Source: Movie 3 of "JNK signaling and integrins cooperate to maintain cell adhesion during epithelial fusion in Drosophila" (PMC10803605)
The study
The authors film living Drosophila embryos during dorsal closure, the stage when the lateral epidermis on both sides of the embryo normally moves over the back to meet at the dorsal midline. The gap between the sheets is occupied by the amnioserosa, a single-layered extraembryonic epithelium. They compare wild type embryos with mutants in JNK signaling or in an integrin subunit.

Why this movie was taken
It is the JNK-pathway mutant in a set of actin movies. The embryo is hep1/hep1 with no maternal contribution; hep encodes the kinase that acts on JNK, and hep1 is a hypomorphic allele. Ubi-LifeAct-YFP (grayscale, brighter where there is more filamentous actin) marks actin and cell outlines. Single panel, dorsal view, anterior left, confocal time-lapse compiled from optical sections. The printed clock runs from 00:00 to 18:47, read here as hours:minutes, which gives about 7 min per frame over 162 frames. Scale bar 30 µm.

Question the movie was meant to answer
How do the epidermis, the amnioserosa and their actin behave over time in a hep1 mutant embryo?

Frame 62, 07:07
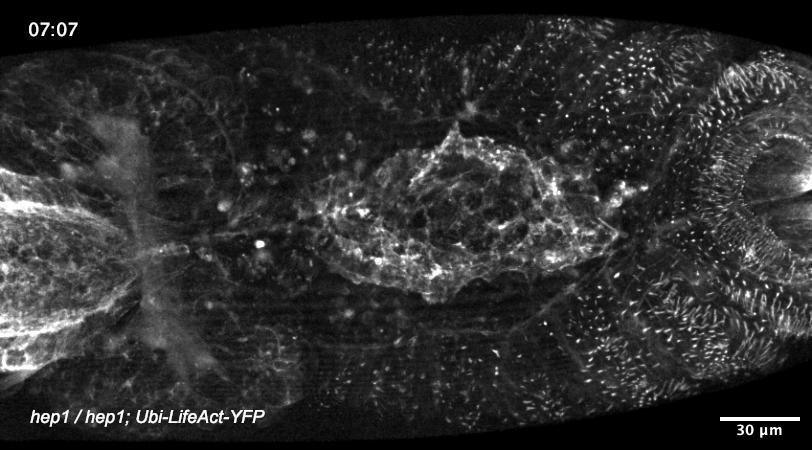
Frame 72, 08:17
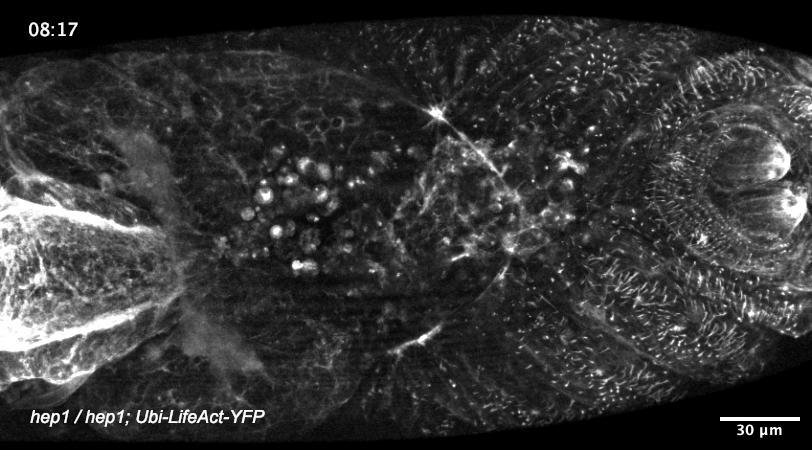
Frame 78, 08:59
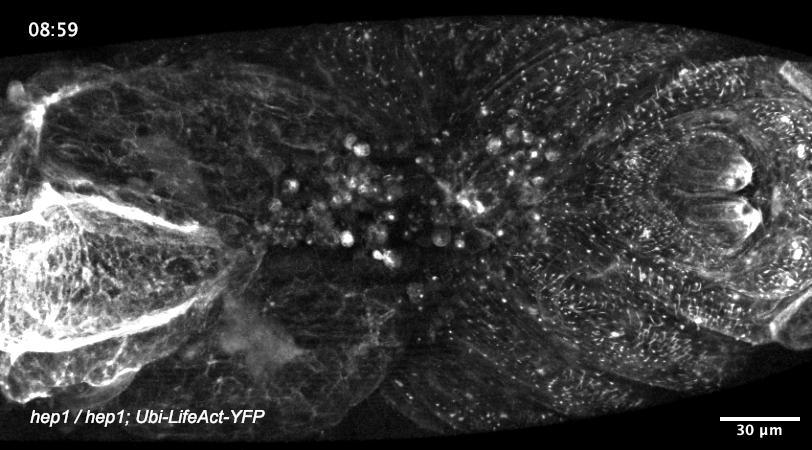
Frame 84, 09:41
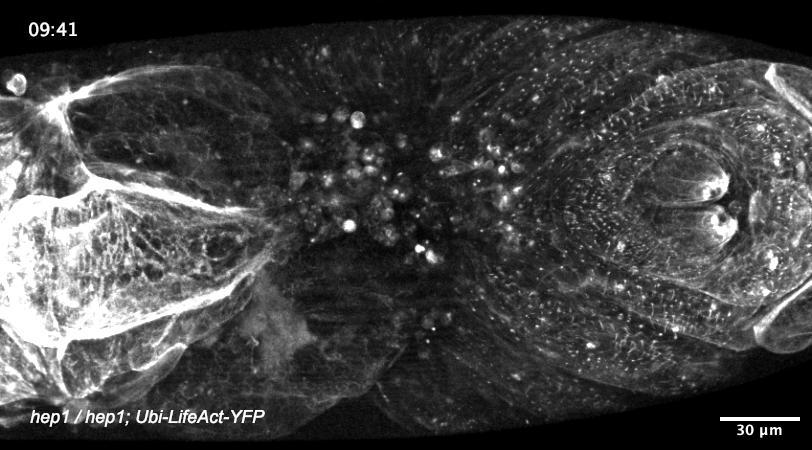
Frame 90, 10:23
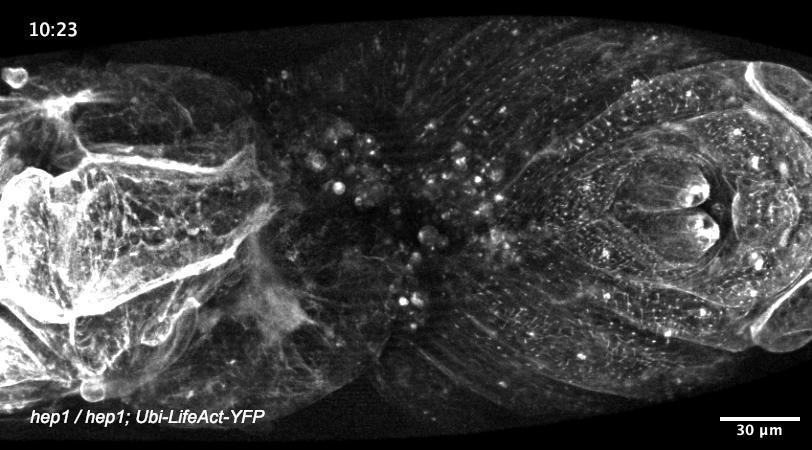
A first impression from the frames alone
One continuous brain-like band may tilt, so that one side slides posteriorly far more than the other, starting hours before the V appears. Seen: the diffuse band is nearly transverse at 05:22-05:50, visibly tilted by 06:25 and more so at 08:17. One side remains visible as the fan through 12:15 while the other is hidden. From 14:21 a rounded lobe and oblique band appear, aligned as if the same structure were now strongly tilted. On the contact sheets I estimate a posterior shift of roughly 110 µm for the leading side and 55-60 µm for the lagging side from 06:25 to about 15:38. A gap then opens between them by 17:37. Inference: the V may be the commissure and hemispheres seen first at about 05:00, which makes the displacement early, one-sided and possibly ending in separation. The first tilt coincides with stretching of the anterior amnioserosa bridge. The notes treat the slide mainly as starting at 12:22. Side-to-side differences in attachment, whole-body bending, or different structures entering focus could also account for it.

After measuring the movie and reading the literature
Probable brain turns in an unclosed fly embryo
In one fly embryo whose back fails to close, a two-lobed band that is probably the brain swings from crosswise to about 50 degrees off, with one side ending up more than twice as far back as the other, and the link between the lobes then fades.

This rests on one hep1 embryo. Three tests it needs could not be run: a neural marker, 3D registration, and a second hep1 embryo with the head in view. Positions are in image coordinates.

When the back of this embryo fails to close, its internal organs lie exposed. One is probably the brain: a smooth, fibrous band with swollen ends crosses the head between two rounded, cell-rich domes, as a commissure with two hemisphere neuropils would.

The first reader was right that the band turns and that it starts early. An automatic line fit goes from 0.3° at 04:54 to 7° at 05:50, 18° at 07:14 and 24.5° at 08:52. From 04:54 to 07:42 the upper lobe moves about 1 µm and the lower about 29 µm. Landmarks read by eye give 36° at 09:34 and 49-58° from 14:07 on; they run 4-7° above the automatic fit where both exist after 07:56. From 05:50 to 15:38 the leading tip moves about 134 µm and the other lobe about 57 µm. The motion is not smooth: the leading tip falls back around 09:34-11:26 and after 15:38.

Are the early band and the late V one object? Probably. The lower half can be followed through a fan to the V's vertex, and the upper lobe, out of sight for about four hours, returns at the same x. The lobe-to-tip span is 93-97 µm early and 93-112 µm late, with a dip to 80. But the V's lower arm has no early counterpart.

Early, both domes stay in view while one lobe moves, so roll alone is a poor explanation; later, roll probably hides the upper lobe. Bending is not excluded. The amnioserosa bridge meets the middle of the band, and tilt continues after it breaks up. No cause was tested.

The final gap is a real loss of signal: the weakest point of the link falls from 63 to 28 grey levels over frames 140-162. Tearing, sinking and degeneration cannot be told apart.

In the other movies the turn is seen in 0 of 5. One mys1 embryo shows a similar dumbbell tilted the opposite way, but static and with a measured span that grows. That speaks against a general rule. Wild type hides the head interior.

The passages of the paper I read mention only extruded gut and other internal structures. Figure 1B shows the band unlabelled. Figures 2-5 and Image2-4 were not opened. What remains new is modest: the timing and size of the turn in one embryo, likely a secondary consequence of an open body wall.

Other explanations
1. Roll or bending of head or body. For: from frame 83 to 99 the upper dome shrinks from view and the wedge shifts toward the upper side (by eye); the posterior end also comes further into view. Against as sole cause of the early tilt: in frames 43-69 both domes stay visible and only one lobe moves in x. Not excluded, as there is no 3D registration. Late contributor 0.5; sole cause 0.15.
2. Different structures entering focus. Against: continuous fan, return at the same x. For: the 4 h gap and the new lower arm. 0.15.
3. Pull by the anterior amnioserosa bridge. For: it stretches during the first tilt. Against: it meets the middle of the band, and tilt goes on from 18° (frame 63), when the bridge is down to debris, to 36°. No force test. Main driver 0.1.
4. Push by the bright anterior wedge (identity inferred), whose apex moves posteriorly across the band in frames 51-84. Could explain the shared slide, 0.4; not the one-sidedness; untested.
5. Nerve cord shortening dragging the brain: cord not seen. 0.15.
6. Degeneration in a dying embryo, for the late brightening and fading: as likely as tearing; the mys1 embryo also ends with one very bright lobe.

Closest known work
Nearest opened: PMC10803605 (source): the same movie, extrusion of internal structures and the tilted band visible in Figure 1B; left as new is only the timing, angle and unequal displacement in one embryo. PMC9905486 (opened, passages): JNK in pioneer neurons shapes the nerve cord, and it considers CNS defects as 'a secondary structural consequence of the general disruption of the embryo anatomy'; no hemisphere rotation in the passages. PMC10390342 (opened, passages): live nerve cord condensation, disintegration without laminin, apparent severing with gut herniation when hemocyte migration is blocked; cord rather than brain, other genotypes. PMC4978892 (opened, passages): failed head involution and dorsal closure scored on cuticles. PMC9553006 and PMC5136136: listing only.

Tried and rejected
Template tracking drifted and was replaced by the ridge fit and gridded landmarks. Outline drift test failed (cropped). Link measure: at hep1 frames 122-135 most minima fall outside the neck, so the fall rests on frames 140-162 (4 frames). In mys1 the link measure gave no trend (61, 64, 49, 49, 48, 43, 53 grey levels) with minima mostly at the lobe end, and commissure contrast picked up neighbouring structures, so separation in mys1 is neither shown nor excluded. Withdrawn from my first version: the 'stiff bar of conserved length' wording, chance sidedness as a finding, and 'within an hour of epidermal detachment', which I did not measure. Amnioserosa bridge as main driver judged unlikely, not tested.

